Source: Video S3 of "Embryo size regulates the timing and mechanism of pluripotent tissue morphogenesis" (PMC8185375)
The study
The authors ask how cell number relates to the way pluripotent tissue forms a lumen (an internal cavity). They use double-sized mouse embryos and, as a culture model, ESC aggregates sorted into small, medium and large, plated in 3D Matrigel without naive pluripotency factors (2i/LIF).

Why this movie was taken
To follow one large aggregate live, alongside movies of a small and a medium one. The ESCs carry an induced GFP-tagged PODOCALYXIN (GFP-PODXL, a luminal protein), shown in gray/white. SYTOX in the medium marks dead cells, shown in green. The gray background looks like a transmitted-light image. Single panel. The printed clock gives hours after removal of naive pluripotency factors, from 24 to 92 h over 69 frames, so about 1 h per frame. Scale bar 50 µm.

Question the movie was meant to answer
How do the shape and interior of a large aggregate change over time, and when and where do the PODOCALYXIN and dead-cell signals appear?

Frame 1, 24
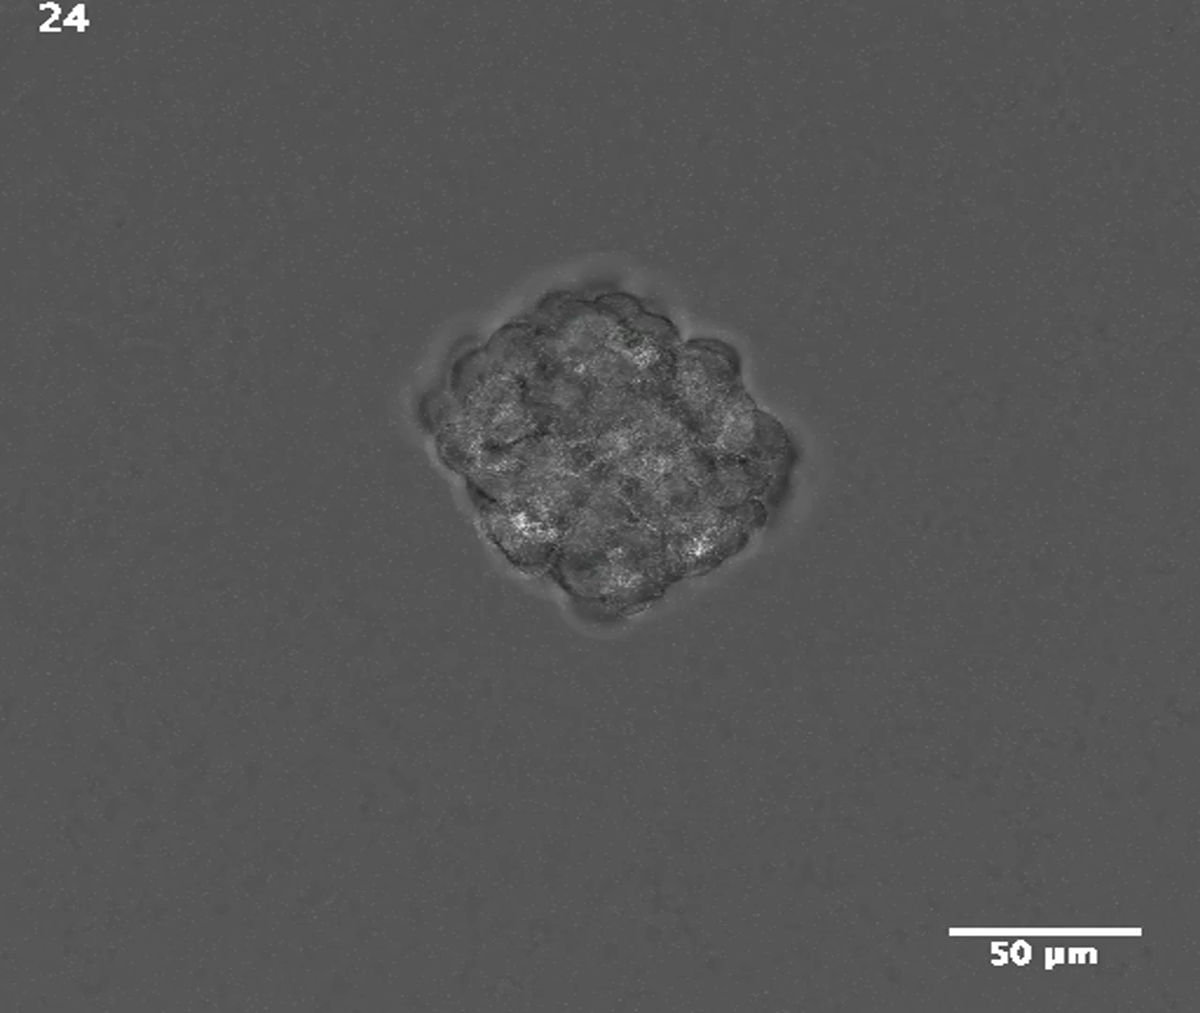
The system is a ball of mouse embryonic stem cells, a culture stand-in for the epiblast, embedded in Matrigel and 24 h out of 2i/LIF. From other work, losing these factors lets cells leave naive pluripotency, while integrin contact with matrix laminin orients them with their bases outward and their apices inward. PODOCALYXIN, a heavily sialylated, negatively charged sialomucin, is then delivered in vesicles to the apical surface, where it helps keep facing membranes apart and open a lumen. A small cluster can do this as a single rosette. In a large one, many cells lack matrix contact, so the movie asks how they organise: by polarising around one or several cavities, by clearing inner cells through death, which SYTOX would report as membranes fail, or by some mixture.

At present the aggregate is solid, about 90 µm across, and its cells are not yet an epithelium: rounded cells bulge individually from the surface, with no smooth basal contour and no visible cavity. GFP-PODXL is grainy and patchy, brightest in a few cells near the periphery, probably in intracellular vesicles or unevenly induced, rather than gathered on a shared apical surface. No clear SYTOX signal marks dead cells, so death has not visibly begun in this view.

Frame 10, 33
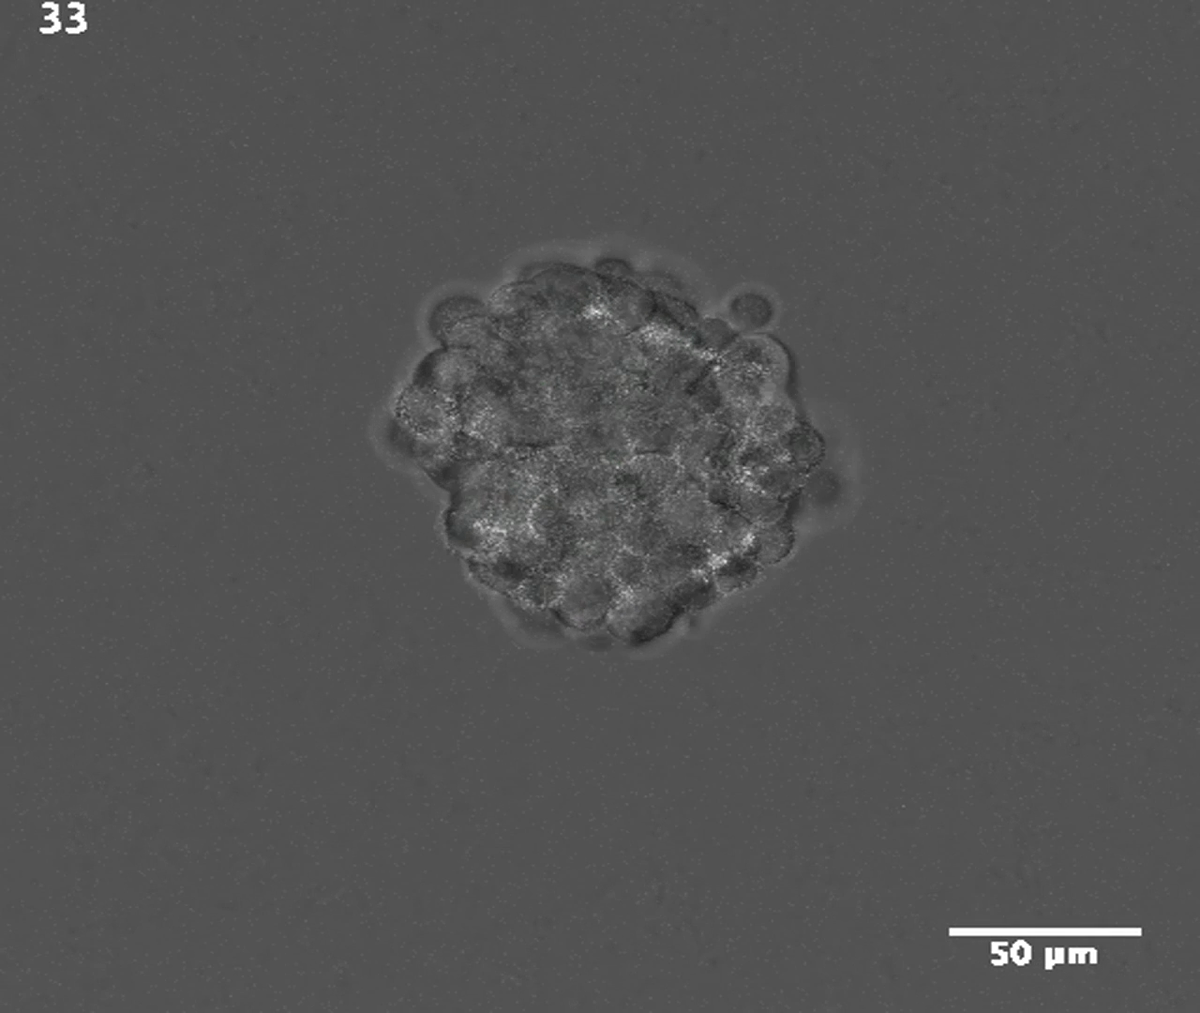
The aggregate is growing by proliferation while its outer cells begin to differ from its core. Its diameter rises from about 90 to 105 µm, which for a rough sphere means about half again as much volume. That fits the fast cell cycle known for mouse ESCs with little net loss, though single divisions cannot be resolved here.

By about 32 h, GFP-PODXL patches form a broken arc roughly one cell in from the surface, along one flank and around part of the rim, while the core stays dimmer and diffuse. Matrix-contacting cells are probably starting to send PODXL vesicles toward their inward faces, at several separate sites; uneven induction could also give this pattern.

No cavity has opened, and the surface remains lobed, so a continuous epithelium has not yet formed. A small round cell or fragment sits just outside from about 26 h without SYTOX signal. No lasting SYTOX signal appears inside either, so core death is still not evident.

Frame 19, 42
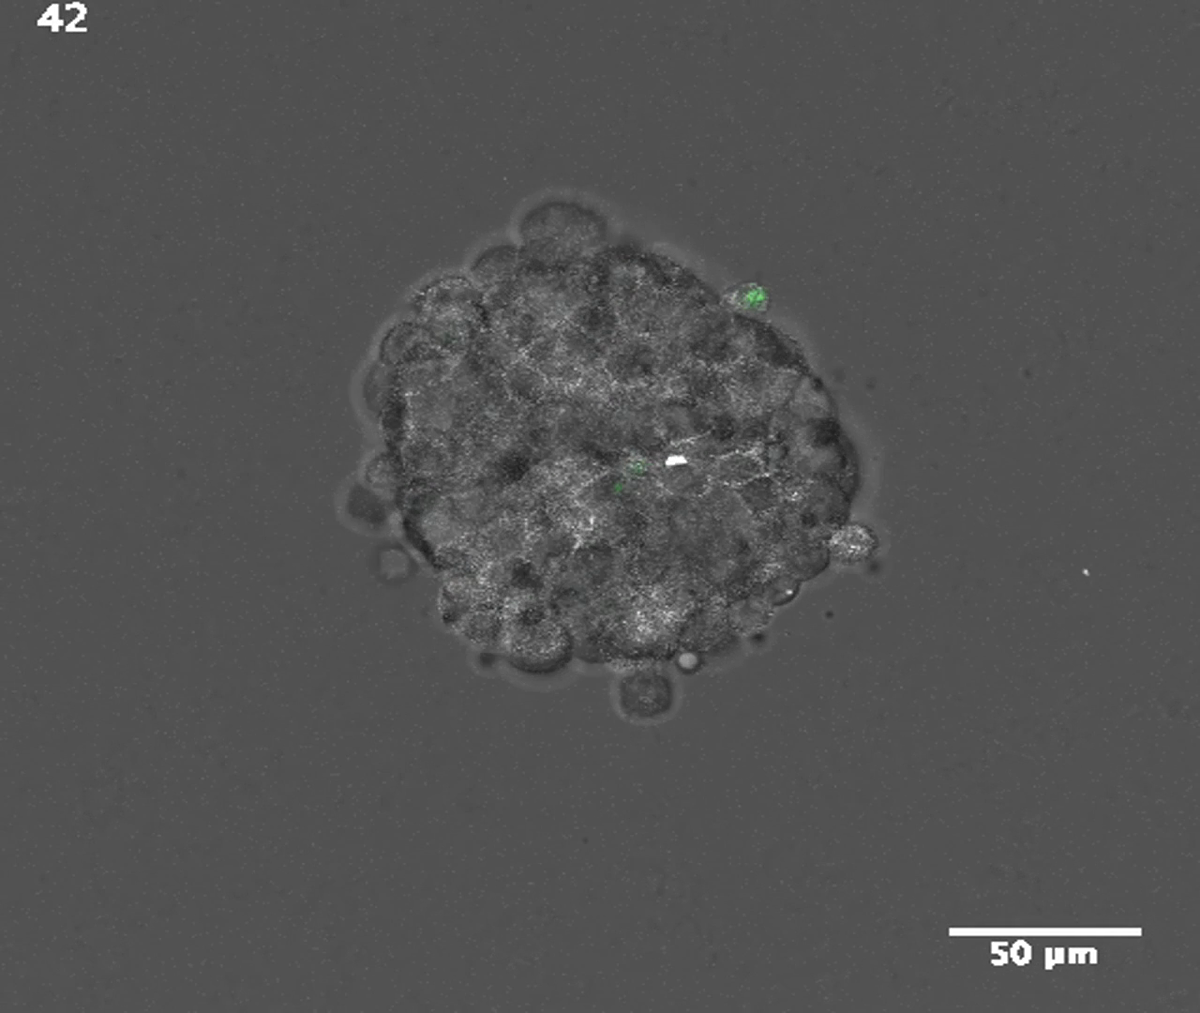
The cells are now moving PODXL from scattered grains to their shared borders, and the first deaths appear. From about 34 to 36 h, GFP-PODXL forms thin lines between cells, and by 38 to 40 h it outlines whole single cells well inside the aggregate. Vesicle delivery to the membrane probably explains this, but outlining a whole cell means PODXL is not yet confined to one apical face. Because these outlines lie deep as well as near the rim, the earlier idea of a distinct outer layer is weakened.

Near the centre, a very bright spot at 40 h is about 5 µm long by 42 h. It could be a small PODXL-rich apical site, or a condensed dying cell or debris, since faint SYTOX specks lie beside it. The loose cell outside turns clearly SYTOX-positive by 42 h, so its membrane has failed.

The aggregate widens to about 120 µm, so growth outpaces loss. One flank has smoothed; elsewhere rounded cells still protrude, and no open cavity is visible.

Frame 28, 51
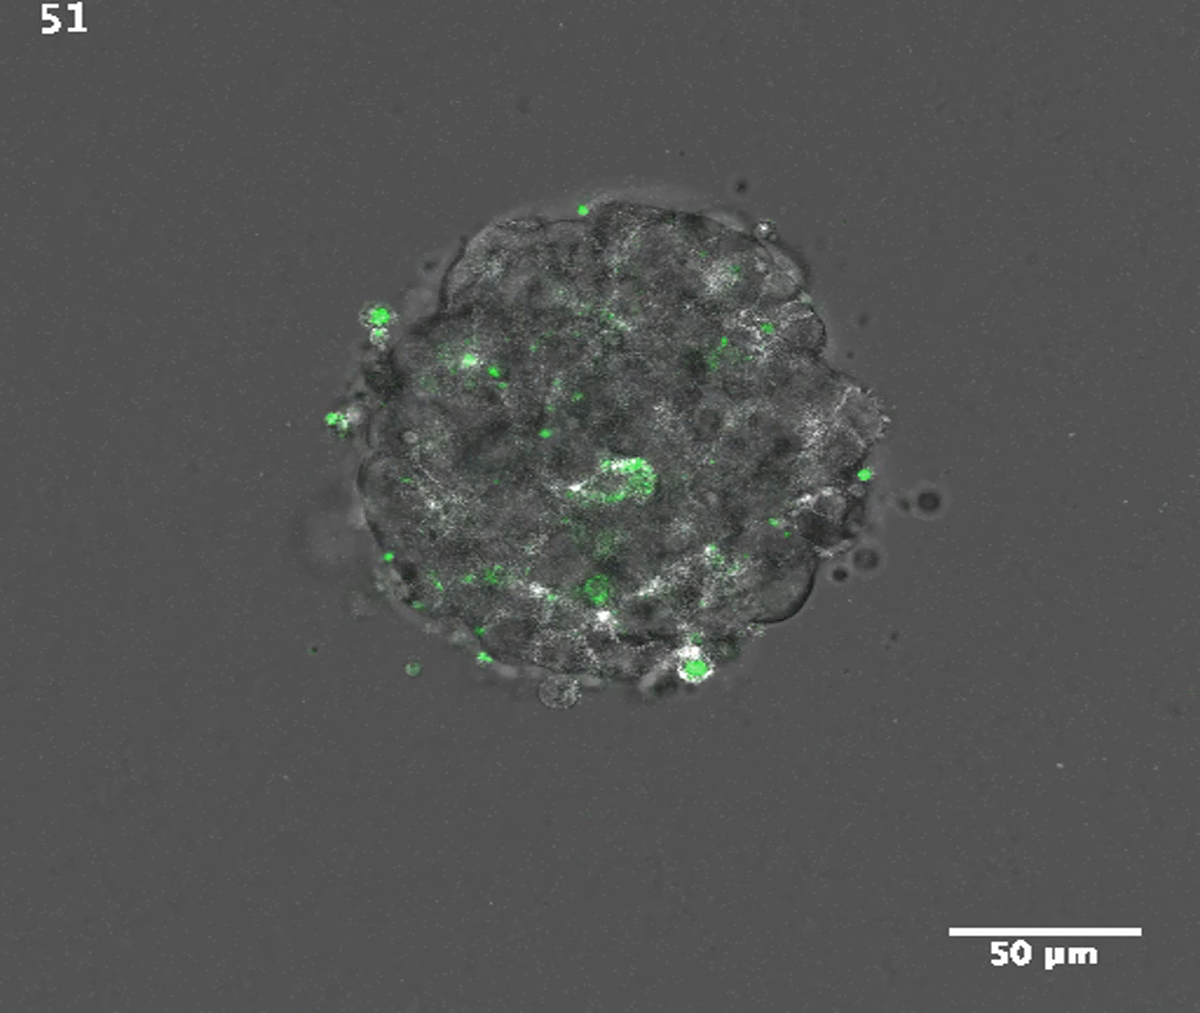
The aggregate enters a phase in which inner cells polarise and die together, and a ring-shaped PODXL site appears near its centre. At 44 to 45 h PODXL lines branch along cell borders, some meeting at bright points, as expected if neighbours are sending it to shared apical sites. SYTOX spots then multiply. From 46 to 48 h a compact SYTOX-positive body with PODXL against it sits at the centre, and from 49 h it is replaced by a ring, about 22 by 12 µm by 51 h. PODXL and SYTOX lie together in the wall, and the middle is darker and nearly SYTOX-free. It may be a small PODXL-lined lumen with dead-cell DNA along its edge. Because a solid dead body came first at this place, a swelling or breaking dying cell cluster is at least as likely.

SYTOX also marks scattered interior cells and fragments at the surface, so death is not confined to the core. Some surface debris is probably extruded cells, and one already carries a bright PODXL rim around SYTOX from 49 h. The bright spot at 42 h cannot be followed into the ring.

Growth slows, reaching about 130 µm, while broader, smoother lobes replace many protruding cells, suggesting that outer cells are cohering.

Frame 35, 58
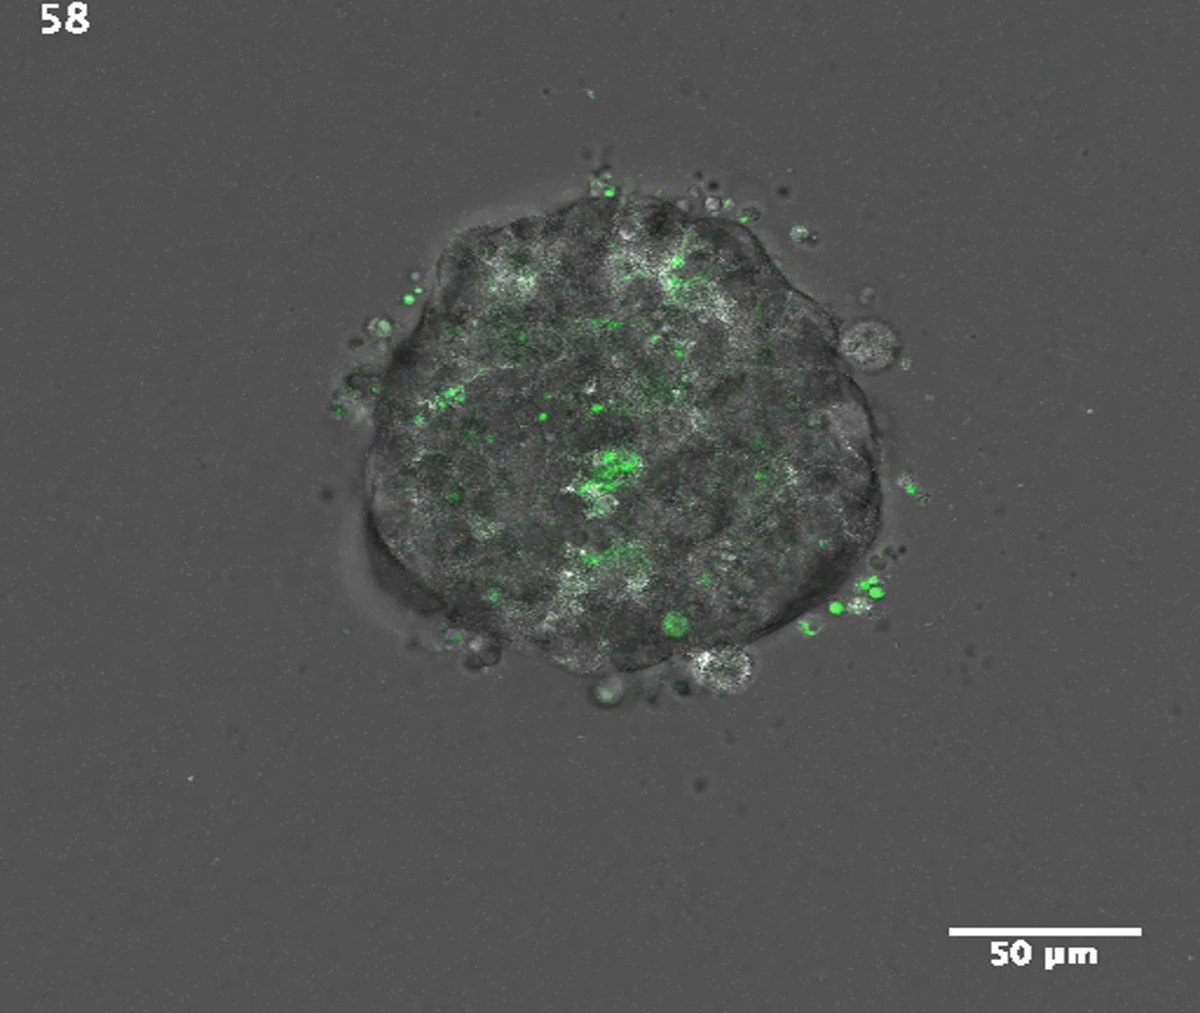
The outer cells are knitting into a continuous epithelium-like surface while death and PODXL delivery stay distributed inside. Separate lobes merge into a smoother contour by 56 to 58 h, clearest along the lower flanks, probably because matrix-attached cells strengthen their junctions and align their bases.

The central ring does not expand. It is still a closed, hollow ring at 52 and 53 h, loses its upper side at 54 h, is an open hook at 55 to 56 h and by 58 h is a filled, irregular patch of mixed PODXL and SYTOX about 20 µm long. The ring therefore lasted about five hours and then closed in, which weakens the small-lumen reading: it may be a dying cell cluster, or a cleft that filled with debris, though a shift in focal plane could also hide a cavity. This patch is the densest SYTOX site in the aggregate. Smaller mixed patches lie below it and toward the upper rim, so the cells have several candidate sites and no shared cavity.

Width holds near 130 to 135 µm, so proliferation is now probably offset by death, shedding or compaction. SYTOX-positive fragments ring the surface, but one large rounded cell outside since 54 h remains SYTOX-negative.

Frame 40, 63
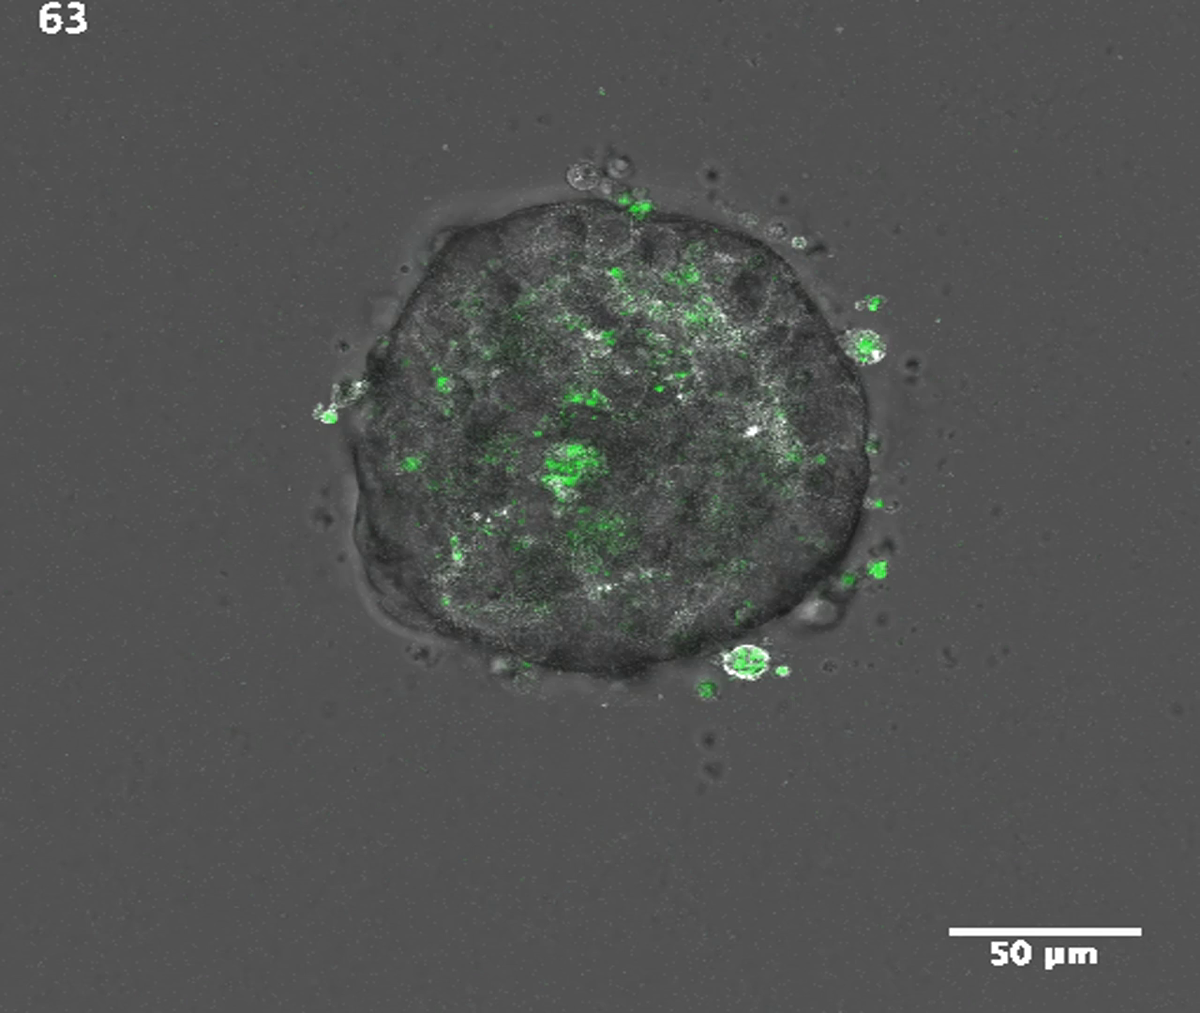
The outer cells complete a smooth, cohesive boundary, and beneath it PODXL is beginning to favour a position consistent with their inward faces. The last lobes along the upper rim flatten by about 59 to 60 h. At 60 h PODXL forms short lines near one upper flank, and by 63 h a broken band curves roughly 20 µm inside that flank, with a dimmer, largely SYTOX-free rim outside it. The rim cells are probably becoming columnar and sending PODXL inward, which partly revives the outer-layer idea, though only on this side.

The core does not clear. The central PODXL and SYTOX patch persists at about 15 to 20 µm without hollowing, so dead material is probably trapped there. Width stays near 133 µm.

Outside, the large rounded cell becomes SYTOX-positive from 59 h and shrinks. A PODXL-rich cell at the lower edge also dies, leaving a PODXL rim around SYTOX. Dying cells can therefore make such rings, further weakening the early lumen reading.

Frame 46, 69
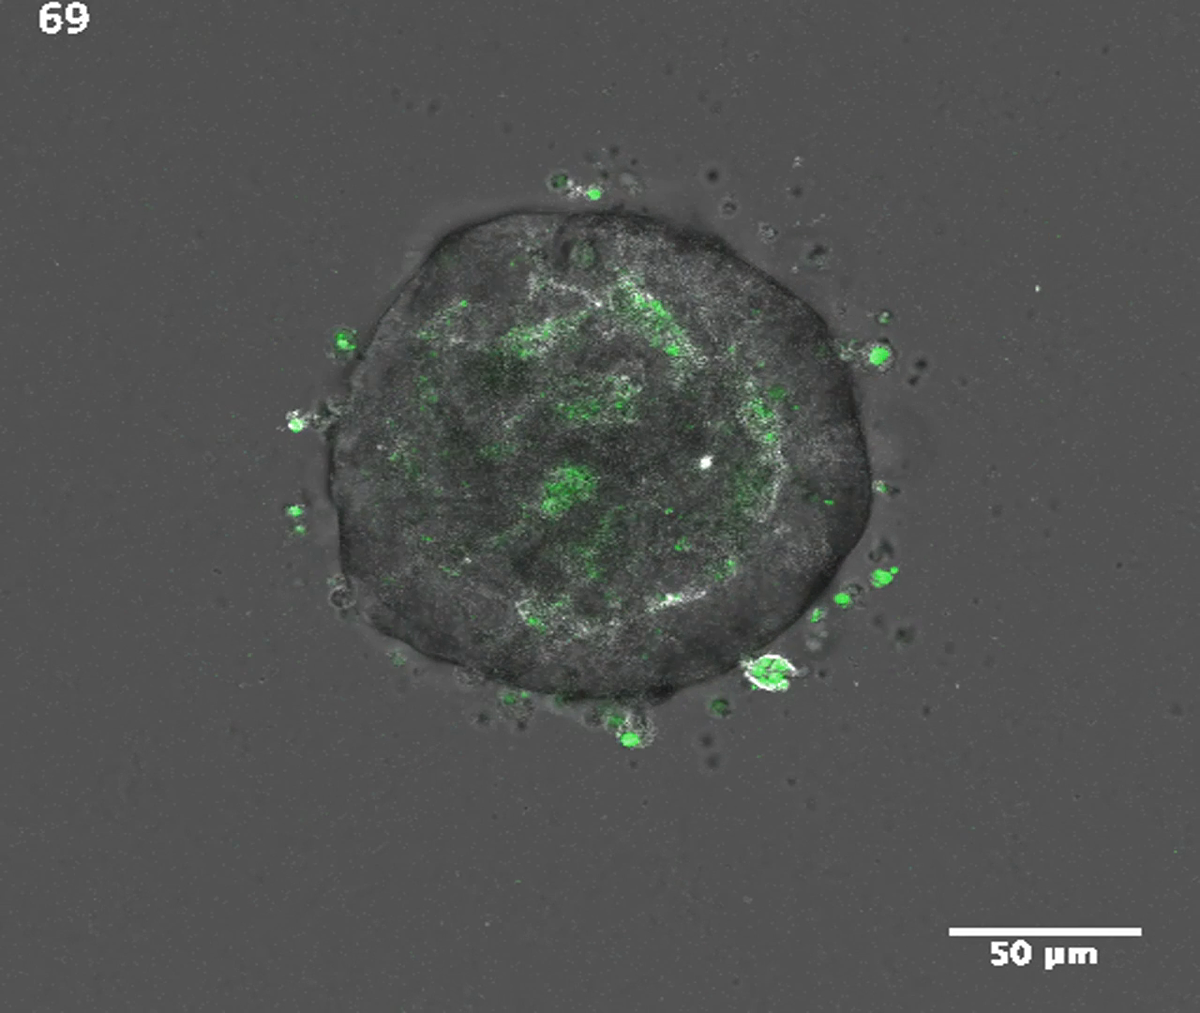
The outer cells now share a polarity axis around much of the aggregate, so PODXL marks a boundary between a living rim and a mixed core. At 64 h it lies in separate patches inside the upper and one side flank. By 68 to 69 h these and a sharp line inside the lower flank form a broken arc around more than half the circumference, about 20 µm from the surface. This extends the band I had placed on one side only, though the opposite flank remains diffuse. The rim is probably one tall cell layer with apices facing inward.

SYTOX mixes with PODXL along the upper and side arc, and the outermost 15 µm becomes almost free of it, but the deepest tissue still holds the densest SYTOX. Inner cells are therefore dying at more than one depth, and the overlap at the arc does not show where they died. In embryoid bodies, cells touching basement membrane become epithelium while the others undergo apoptosis (PMC4048262); that may apply here.

The core remains filled. Its central SYTOX patch dims at 67 to 68 h and partly recovers by 69 h, so a focal shift is likelier than DNA breakdown. Width reaches about 140 µm, so growth resumes slightly without an open cavity.

